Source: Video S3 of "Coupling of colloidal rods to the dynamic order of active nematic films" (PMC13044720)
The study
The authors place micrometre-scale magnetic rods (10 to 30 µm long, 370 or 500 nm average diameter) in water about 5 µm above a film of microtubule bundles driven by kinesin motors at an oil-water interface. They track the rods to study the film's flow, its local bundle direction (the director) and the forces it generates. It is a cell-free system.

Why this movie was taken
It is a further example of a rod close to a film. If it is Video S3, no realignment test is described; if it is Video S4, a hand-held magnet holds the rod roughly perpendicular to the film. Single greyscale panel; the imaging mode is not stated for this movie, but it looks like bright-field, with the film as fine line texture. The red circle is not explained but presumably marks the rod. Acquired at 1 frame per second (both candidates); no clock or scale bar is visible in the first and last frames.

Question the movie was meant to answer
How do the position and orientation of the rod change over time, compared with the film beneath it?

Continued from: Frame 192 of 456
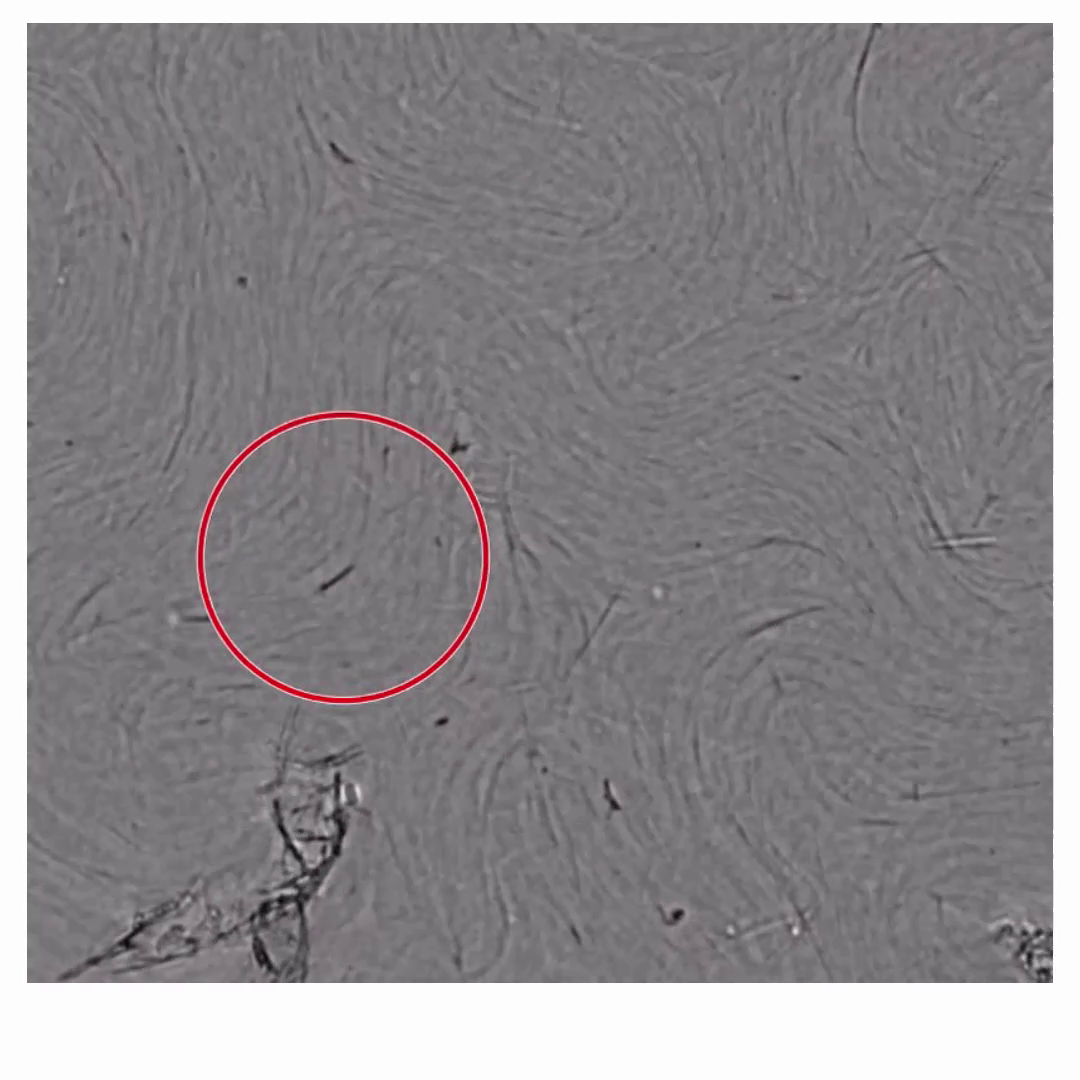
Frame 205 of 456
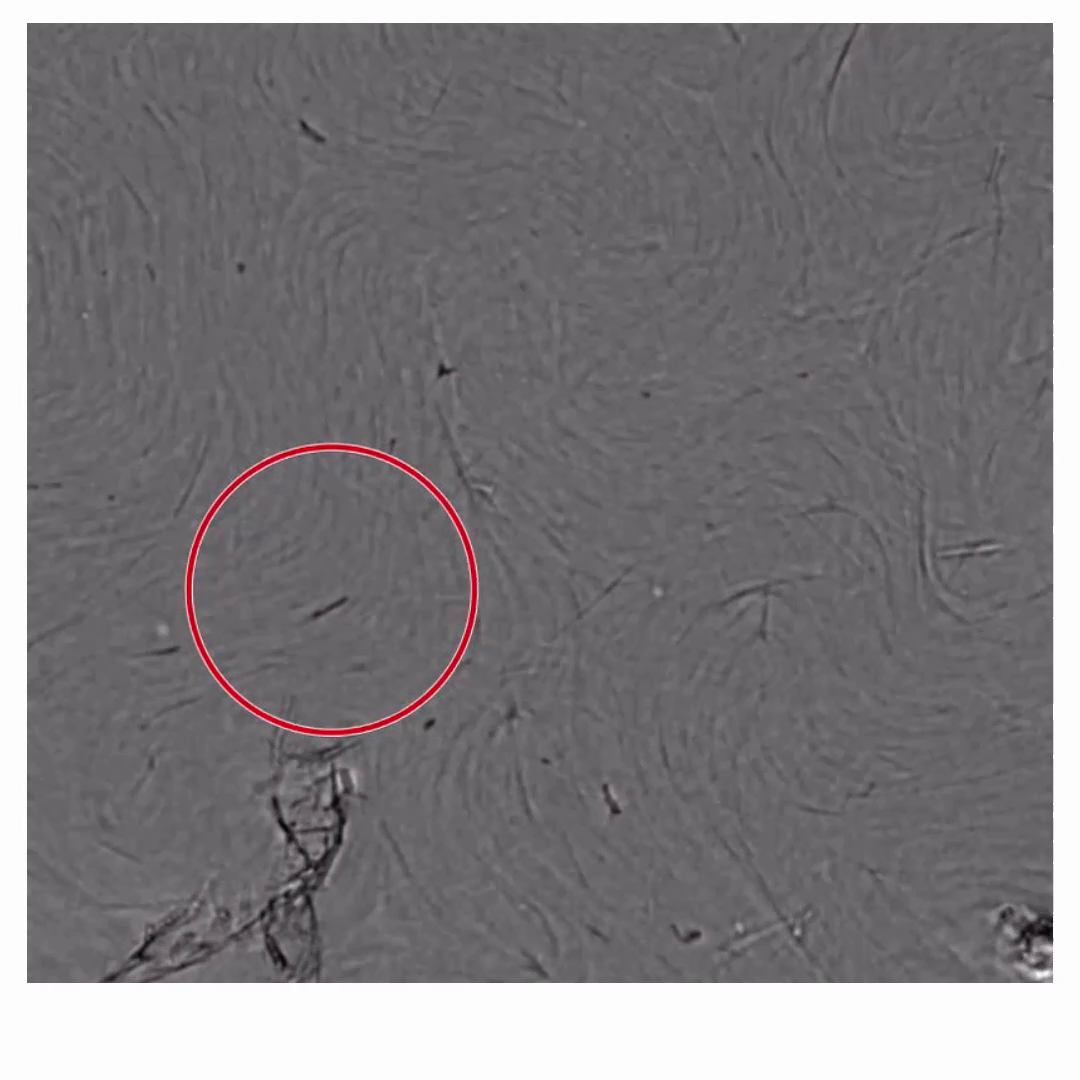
The far side of the film still streams past the rod in the counterclockwise sense, but the rod now turns slightly against it: roughly 6° clockwise in about 10 s. The flow carries it about three-quarters of a rod length, steeply across its axis, while the branched fragment on the far side travels about 2.5 times as far the opposite way.

Local vorticity of that sense cannot alone produce this backward turn. A slender neighbour rotates roughly 10° counterclockwise, so the two approach a common direction, and their separation grows by about a fifth along a shallow line that barely turns. Extension along such an axis would pull the steeper rod clockwise and the flatter neighbour counterclockwise. The bundles around the rod tilt clockwise too, by about 10°, and stay within a few degrees of it, so steering by the director fits equally well. A magnetic torque on both is not excluded, but the film's own strain and bundle direction explain their opposite turns without one.

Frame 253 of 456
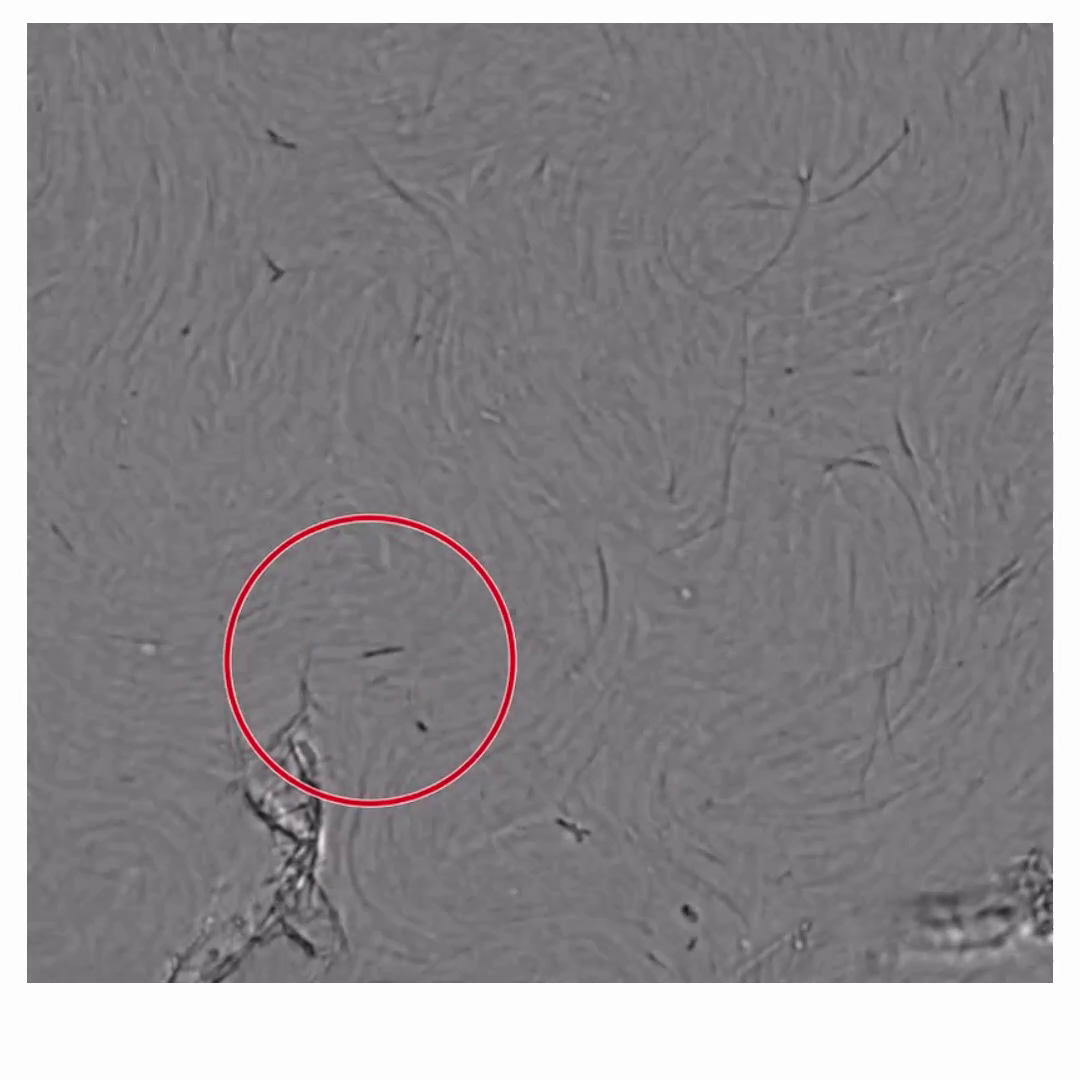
The film's flow around the rod has changed character: local turning is now mostly clockwise, so the counterclockwise swirl no longer governs it. The rod steepens by several degrees over about 19 s, then rotates roughly 25° clockwise to lie shallow. Its slow path, about two rod lengths, bends from descending to slightly rising, so its heading and axis turn in opposite senses.

The director leads this change. Bundles around the rod become shallow first and lie up to 15–20° from its axis for about 15 s; the rod then swings down to within about 5° of them. That is a clear departure from the director followed by a return to it, although clockwise flow acts in the same sense. The short dark object nearby stays almost in place yet turns some 90° clockwise, suggesting clockwise vorticity there. The slender neighbour moves away, widening the gap by about two-thirds along a shallow line that itself tips clockwise, so extension probably acts too.

The pale-cored rod turns about 30° counterclockwise, further evidence against one uniform field, and against my earlier guess that it is weakly coupled. The dense mass sends thin strands toward the rod, probably drawn out by flow; contact is not resolved.

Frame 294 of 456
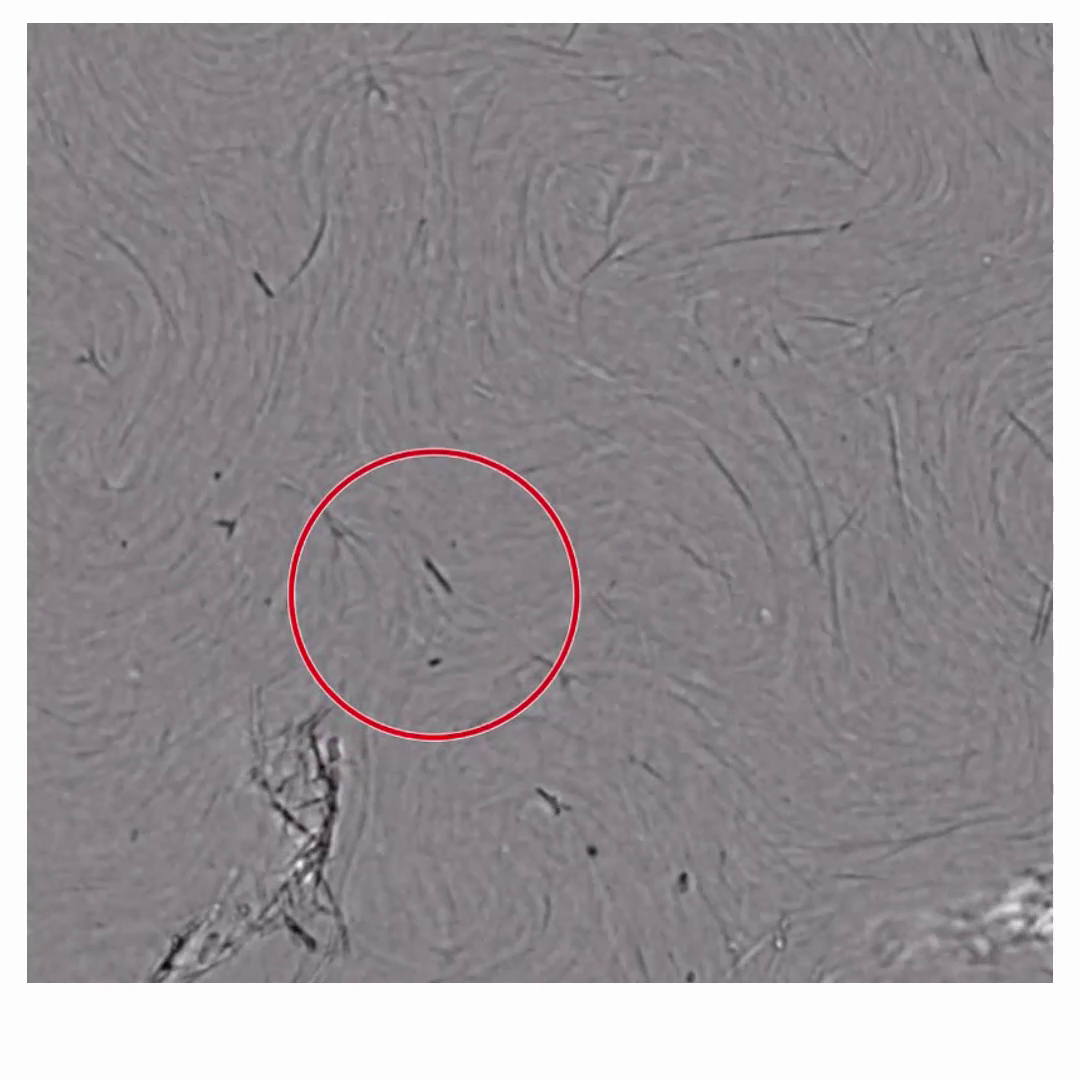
Clockwise vorticity now appears to be a main driver of the rod, which turns about 60–65° in roughly 32 s: fast for the first 15 s (about 3°/s), then at about a third of that rate as it becomes steep. The film carries it a little over two rod lengths, ending almost across its axis, so it is still a passenger.

The short object beside it turns about twice as far, also clockwise and also slowing, while their separation hardly changes. A stubby particle should feel mainly vorticity, whereas strain can hold back a slender rod, so the difference fits both acting together. The director does not drop out, however: bundles around the rod also go from shallow to steeply oblique and stay within about 8° of it.

A branched strand separates from the dense mass and travels alongside, tilting counterclockwise toward the rod's new angle. This convergence suggests a shared extension axis or director. The strand stays clear of the rod, so it is unlikely to be pulling on it. The pale-cored rod again turns counterclockwise, about 35°.

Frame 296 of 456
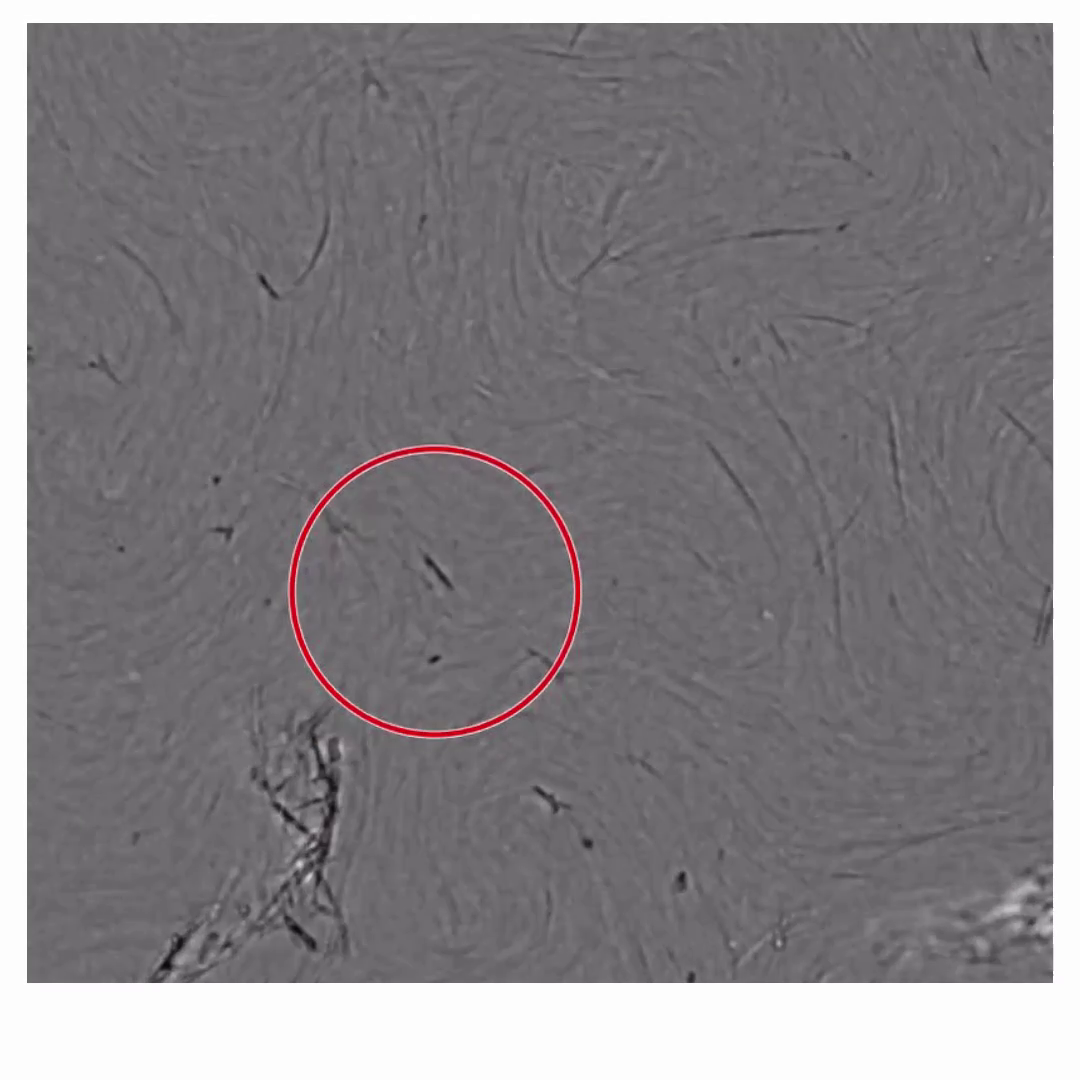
The film keeps flowing, but these frames contain only one new image, about 1 s later, and the rod barely responds: it moves less than a tenth of its length, still oblique to its axis, and its angle holds within a degree or two. At its recent slow rate it would have turned only about that much, so this cannot show whether the clockwise turn has ended.

The flow stays uneven. Particles to one side of the rod move slightly the opposite way, while a small dark particle beyond the circle and a forked bundle on the far side travel about two to four times as far as the rod, in different directions. Such mixed motion rules out a simple shift of the field. The bundle texture fades everywhere at once as overall brightness drops, so it is probably an imaging change rather than loss of alignment. The dense mass stays almost still.

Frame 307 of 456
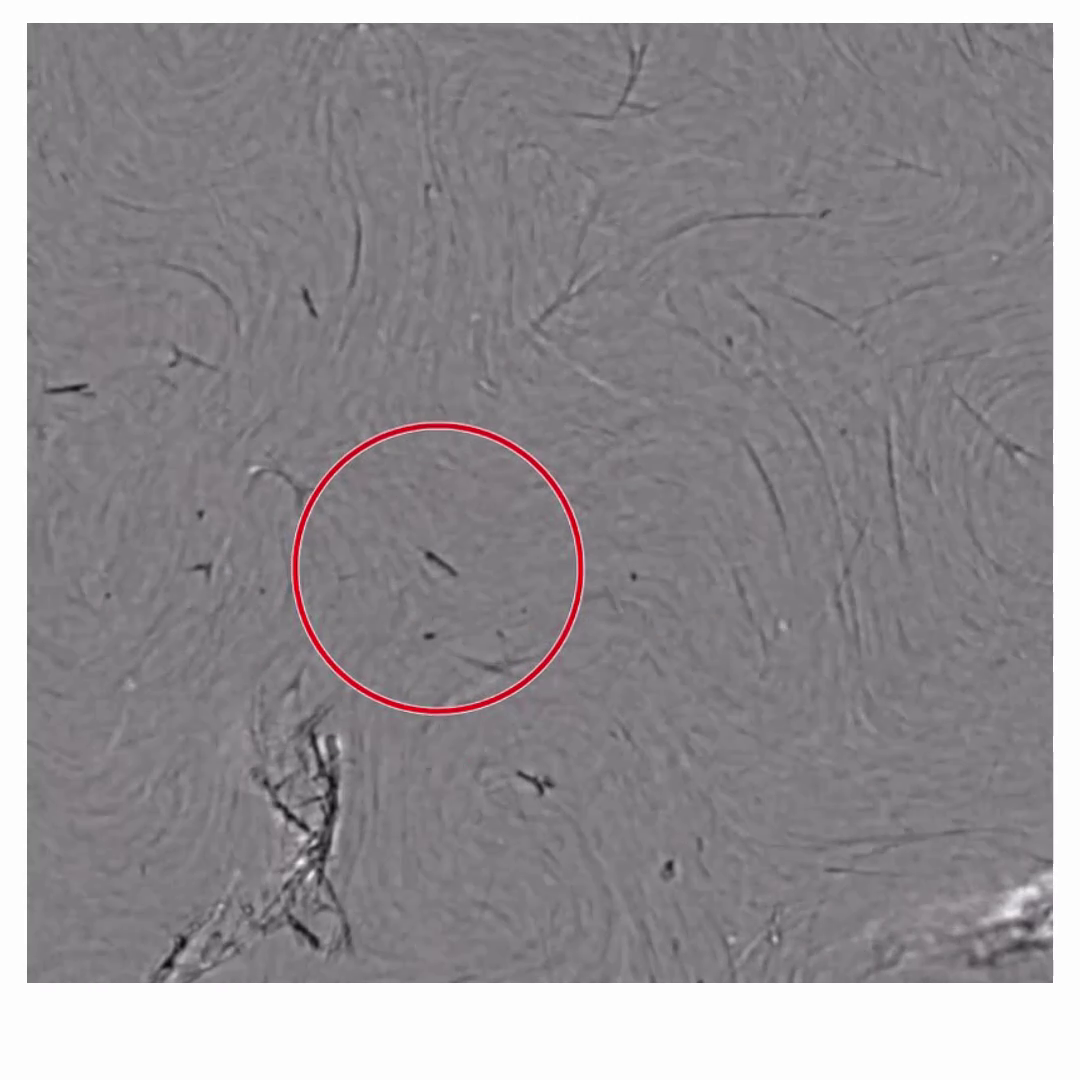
The film now strains more than it spins around the rod, and the rod's clockwise turn has ended and reversed: it rotates about 13–15° counterclockwise in roughly 9 s, fairly steadily, becoming shallower while moving only about a quarter of its length. The short object nearby turns roughly 20° clockwise toward a similarly shallow angle, so vorticity of one sense cannot explain both.

Particle spacing suggests why. The branched bundle beyond the rod's upper end moves away, widening the gap by a third or more along a shallow line that barely turns, while the short object comes about 15% closer from below. Stretching along that line with compression across it, probably produced by motor-driven bundle extension, would swing both bodies toward it. Bundles around the rod are faint and weakly ordered; as far as they can be read, they briefly lie some 15° from the rod, on the steeper side, so director alignment explains this turn less well than strain.

Another dark rod, initially almost parallel to the circled one, turns nearly 20° clockwise, ending some 30° apart from it. If both are magnetic, a uniform field is not controlling them.

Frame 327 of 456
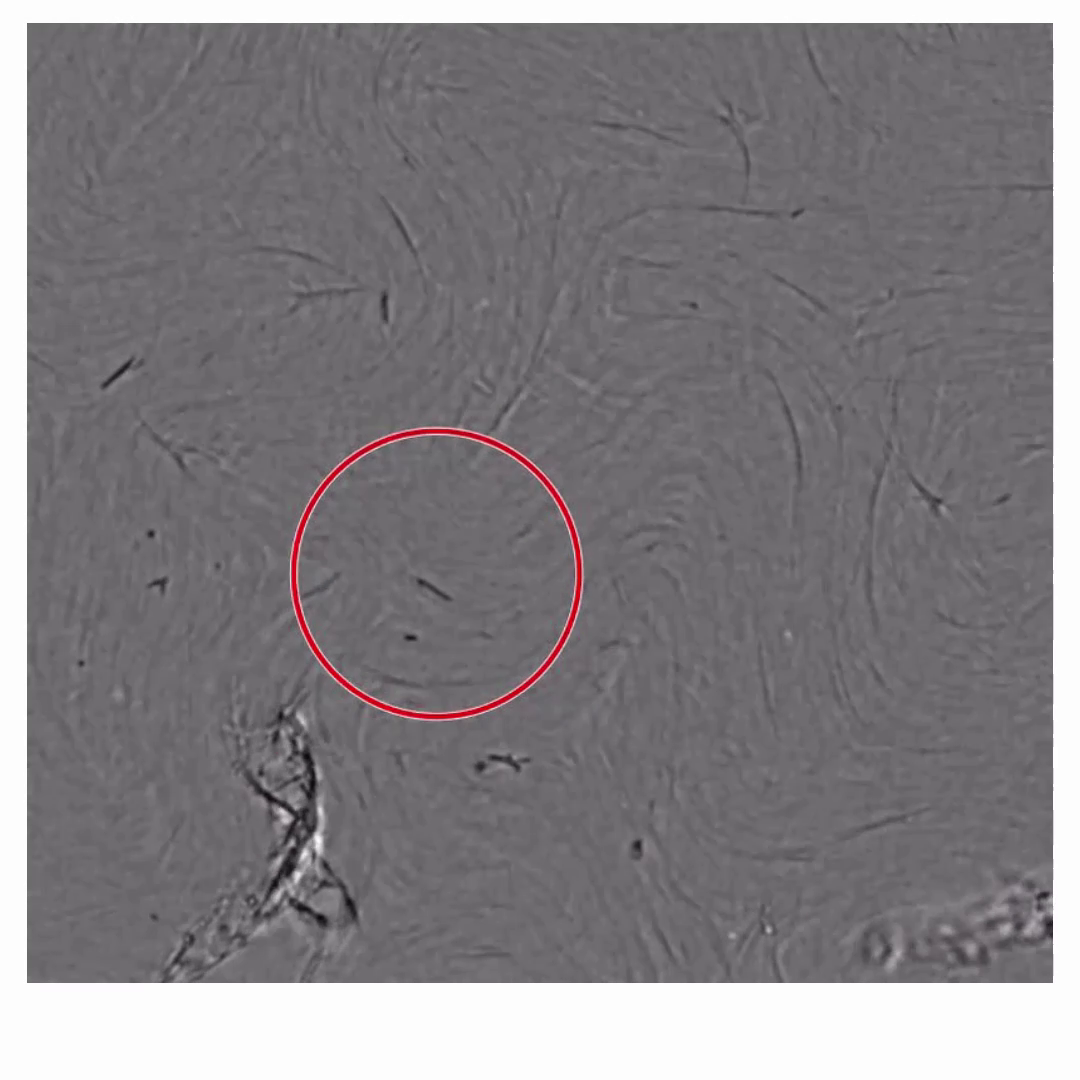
The film keeps stretching around the rod, whose counterclockwise turn slows and pauses: it gains about 7° in the first 8 s, then roughly holds its angle while drifting two-thirds of a rod length, mostly across its axis and faster late on.

The branched bundle beyond its upper end recedes, widening the gap by some 60% along a line that stays within a few degrees of one direction. The rod pauses almost parallel to that line, while the short object comes about 30% closer from below. This supports the earlier idea of strain swinging the rod toward an extension axis. A strand shed near the dense mass moves opposite to the rod and tilts clockwise, implying clockwise shear on that side, which would not turn the rod this way. Nearby bundles lie within about 10° of the rod again, so director alignment remains possible.

The short object swings counterclockwise and then back, so local rotation is unsteady. Two other dark rods turn oppositely, by roughly 20–40°, again against uniform magnetic steering. The mass's upper end bends while its base barely moves, probably because it is partly anchored.

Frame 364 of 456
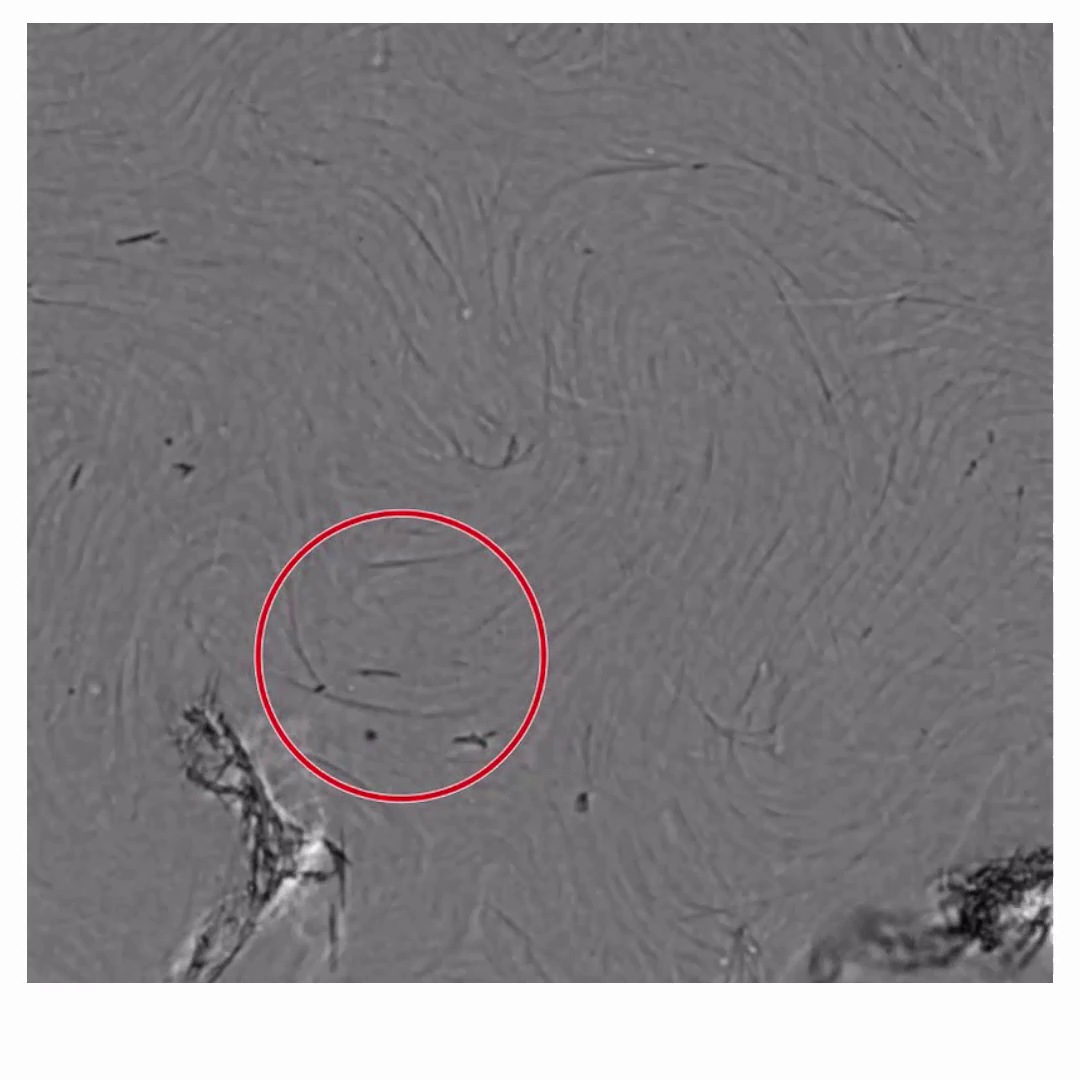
Strain in the film still reorients the rod, which turns about 25–30° counterclockwise, fairly steadily, in roughly 29 s and becomes almost level. The flow carries the rod about 2.5 rod lengths, mostly across its axis.

The short object moves clockwise around the rod, so their connecting line and the rod approach a similar shallow direction from opposite sides. Their gap shrinks slightly and then widens, as expected when compression gives way to extension. Below the rod, a branched fragment comes about 40% closer, while a particle beside that fragment separates from it roughly fourfold along a shallow line. A strand above tips clockwise to become almost parallel to the rod.

Strain therefore explains these opposite turns better than one vorticity. Bundles around the rod turn counterclockwise more slowly, so by the end the rod lies some 10–15° beyond their average direction, which alignment by the director alone would not predict. A hairpin of bundles, probably the head of a +1/2 defect, advances toward the rod and may drive this compression.

